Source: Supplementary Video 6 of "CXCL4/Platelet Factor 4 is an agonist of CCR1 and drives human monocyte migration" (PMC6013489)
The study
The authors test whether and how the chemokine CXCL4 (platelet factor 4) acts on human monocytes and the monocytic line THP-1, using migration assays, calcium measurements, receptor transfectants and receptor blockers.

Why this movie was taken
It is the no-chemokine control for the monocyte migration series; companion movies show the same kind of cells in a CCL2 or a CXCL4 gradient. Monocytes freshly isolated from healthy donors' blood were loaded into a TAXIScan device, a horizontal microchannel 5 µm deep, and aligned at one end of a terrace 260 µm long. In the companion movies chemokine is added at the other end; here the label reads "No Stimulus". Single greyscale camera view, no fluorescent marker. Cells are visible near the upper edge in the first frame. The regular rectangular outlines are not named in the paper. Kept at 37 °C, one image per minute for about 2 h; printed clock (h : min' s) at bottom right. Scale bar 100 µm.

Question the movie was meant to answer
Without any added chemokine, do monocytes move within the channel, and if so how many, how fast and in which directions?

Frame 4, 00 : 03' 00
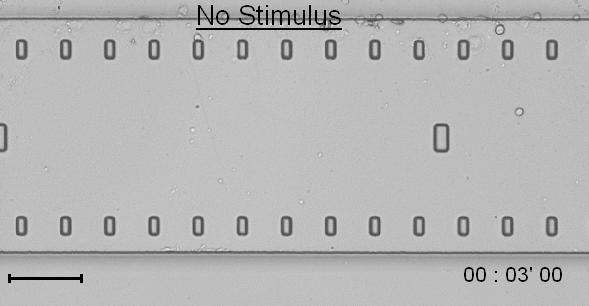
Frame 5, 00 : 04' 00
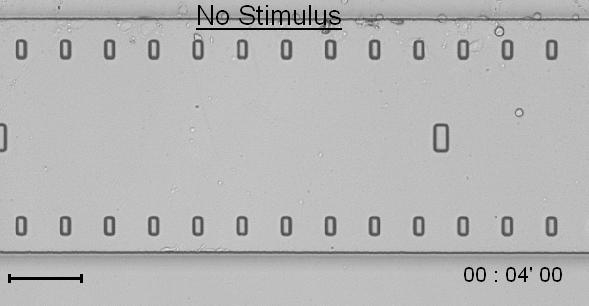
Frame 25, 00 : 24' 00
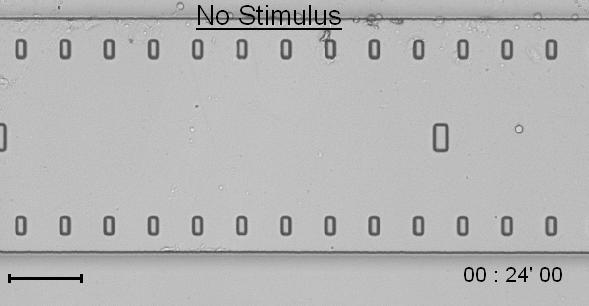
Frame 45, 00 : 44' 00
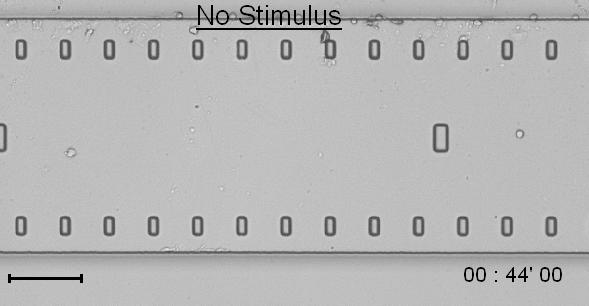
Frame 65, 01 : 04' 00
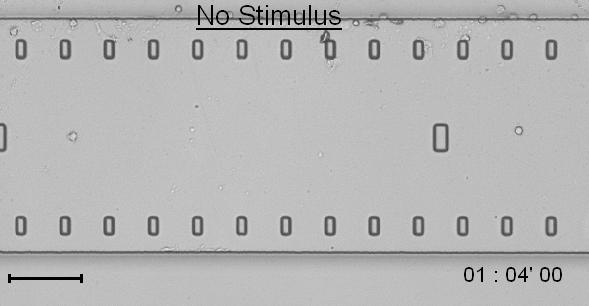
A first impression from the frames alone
Monocyte completes about three same-way laps of one pillar without chemokine, then lets go. Seen: the cell is on one long side at frames 18, 31, 52 and 65. In between it passes the inner end (21, 35, 55), the opposite side (24, 38, 58) and the outer end (about 41-44, 62), always turning clockwise as viewed. It lets go at the inner end around frame 69. The sampled laps last about 13, 21 and 13 min; much of the slow one is spent near the outer, crowded end. Established: confinement and walls can stabilise leukocyte polarity. Inference: a long-lived front is steered by a convex wall, so low net migration hides strong persistence. Endpoint counting would score this cell as non-motile for almost an hour. The delayed step is detaching from the wall, and it occurs at the same end where earlier laps turned the corner.

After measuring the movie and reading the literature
Unstimulated monocyte circles one pillar three times
With no attractant added, one human monocyte crawled around a small pillar a little over three times in the same direction in 52 minutes, then let go and moved into the open channel.

What could not be tested comes first. These movies have no adhesion block, no pillar-free terrace, no actin label and no second unstimulated-monocyte recording; the file that looked like one is this movie again. The behaviour can be measured, its cause cannot.

Monocytes squeezed into a 5 um gap without added chemokine are expected to wander. One does so in an orderly way: it walks round and round one support pillar, the tenth in the row nearest the loading edge. Following every frame and tracking its angle, I find 3.17 turns in 52 minutes, all clockwise as viewed. Thirty-seven one-minute steps advance by more than 10 degrees and one goes back by more than 10; 24 other settings give 3.16-3.19 turns. Empty pillars give no such pattern. The first reader's lap times of 13, 21 and 13 min are right. The cell stalls at the outer end and again on the left wall, then leaves at the inner end at frames 69-72.

It is very likely one cell: the angle is continuous and the neighbour at pillar 462 is visible at the same time. Faint frames and debris leave a small doubt. Flow does not explain it, although a round cell nearby does drift: neighbouring pillars show both directions.

It is rare. Three laps occur at 1 of 13 first-row pillars here and 1 of 65 over five distinct movies. At least one lap occurs at 3 of 65: this cell, its neighbour at 462, and a CXCL4 monocyte that made about one counterclockwise lap on the wall and another half partly off it. A THP-1 cell went three-quarters round and left outward. CCL2 and unstimulated THP-1 movies show no full lap. Most visits are half a lap or less, and one trace reverses on its wall. So wall contact alone does not produce circling.

The best explanation is ordinary front persistence plus adhesion to a wall: a thin front leads and a compact rear trails. That this cell's low net displacement hid strong persistence is seen. That the wall's convexity steers or stabilises the front is untested, and re-use of its own trail remains possible.

The paper reports long, poorly directed unstimulated tracks but not circling in the passages read; one pooled track has a loop that may be a lap. Cells past the pillars were tracked by hand each minute, so this cell probably qualified, against the first reader's endpoint argument. Fig. 10 was not opened. The nearest paper opened, PMC10499897, describes immune-like cells evading obstacles. New here is one measured example.

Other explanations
1. Different cells visiting in turn: against, angle is continuous from lap to lap and no arrival is seen; for, faint frames and debris at 40-49. About 7%.
2. Passive rotation by flow: for, a round cell nearby drifts inward in about frames 7-18, so some passive transport exists; against, neighbouring pillars show the opposite direction and the circling cell changes shape and stalls. About 1%.
3. Image artefact: early pillar-edge residuals occur at all pillars but do not travel. Under 1%.
4. Local cues: debris, secreted signal, or re-use of the cell's own trail, which could favour repeated laps. Untested; about 12% as main cause.
5. Stabilisation of polarity by the convex wall itself, beyond ordinary persistence: untested; the count (1 of 65 pillars with three laps) and the reversal at pillar 109 speak against a general effect. About 5%.

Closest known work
Nearest opened: PMC10499897 (passages): immune-like HL-60 cells balance persistence with evasion of obstacles through Snx33 curvature sensing. Same: an immune-type cell at an obstacle. Differs: evasion, not repeated circling.
PMC12137650 (passages opened): T cells on wavy surfaces favour concave areas and avoid convex ones. Differs: topography, opposite preference, no pillars.
PMC6013489 (source, passages and figures opened): basal motility with low directionality; laps not described.
PMC4262208 (abstract opening only, a check, not opened): amoeboid cells in narrow channels become persistent and unidirectional while touching side walls. Closest in idea; differs in having two straight walls.
PMC10635396 (abstract opening only): THP-1 amoeboid migration in confining channels.
Dictyostelium trapped at pillars ('contact-controlled amoeboid motility', about 2012) is recalled from memory; checks did not return it.
Left as new: one measured multi-lap, one-way orbit of a pillar by a primary human monocyte without added chemokine.

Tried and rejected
MOESM7 as a second unstimulated replicate: rejected, pixel-identical to the main file. Common swirl or handedness: neighbours run both ways. Steps that reverse as often as they continue: 0-3 large reversals against 33-38 forward over 24 settings. Exchange with the cell at pillar 462 in frames 38-52: both cells are visible at once and the 462 cell leaves to the upper right. Laps in Fig. 8C: only one ambiguous loop.
Results against a wider claim: three laps in 0 of 4 other movies; most visits are half a lap or less; the trace at 109 reverses on the wall; the 462 cell left after about one lap at the outer end, not the inner, and what is taken to be the same cell came back the other way; the CXCL4 cell stalled and was partly off the wall in its last half lap; the THP-1 cell left outward. The CCL2 kymograph has a strong background from an uncorrected shift, so a faint lap there could be missed.

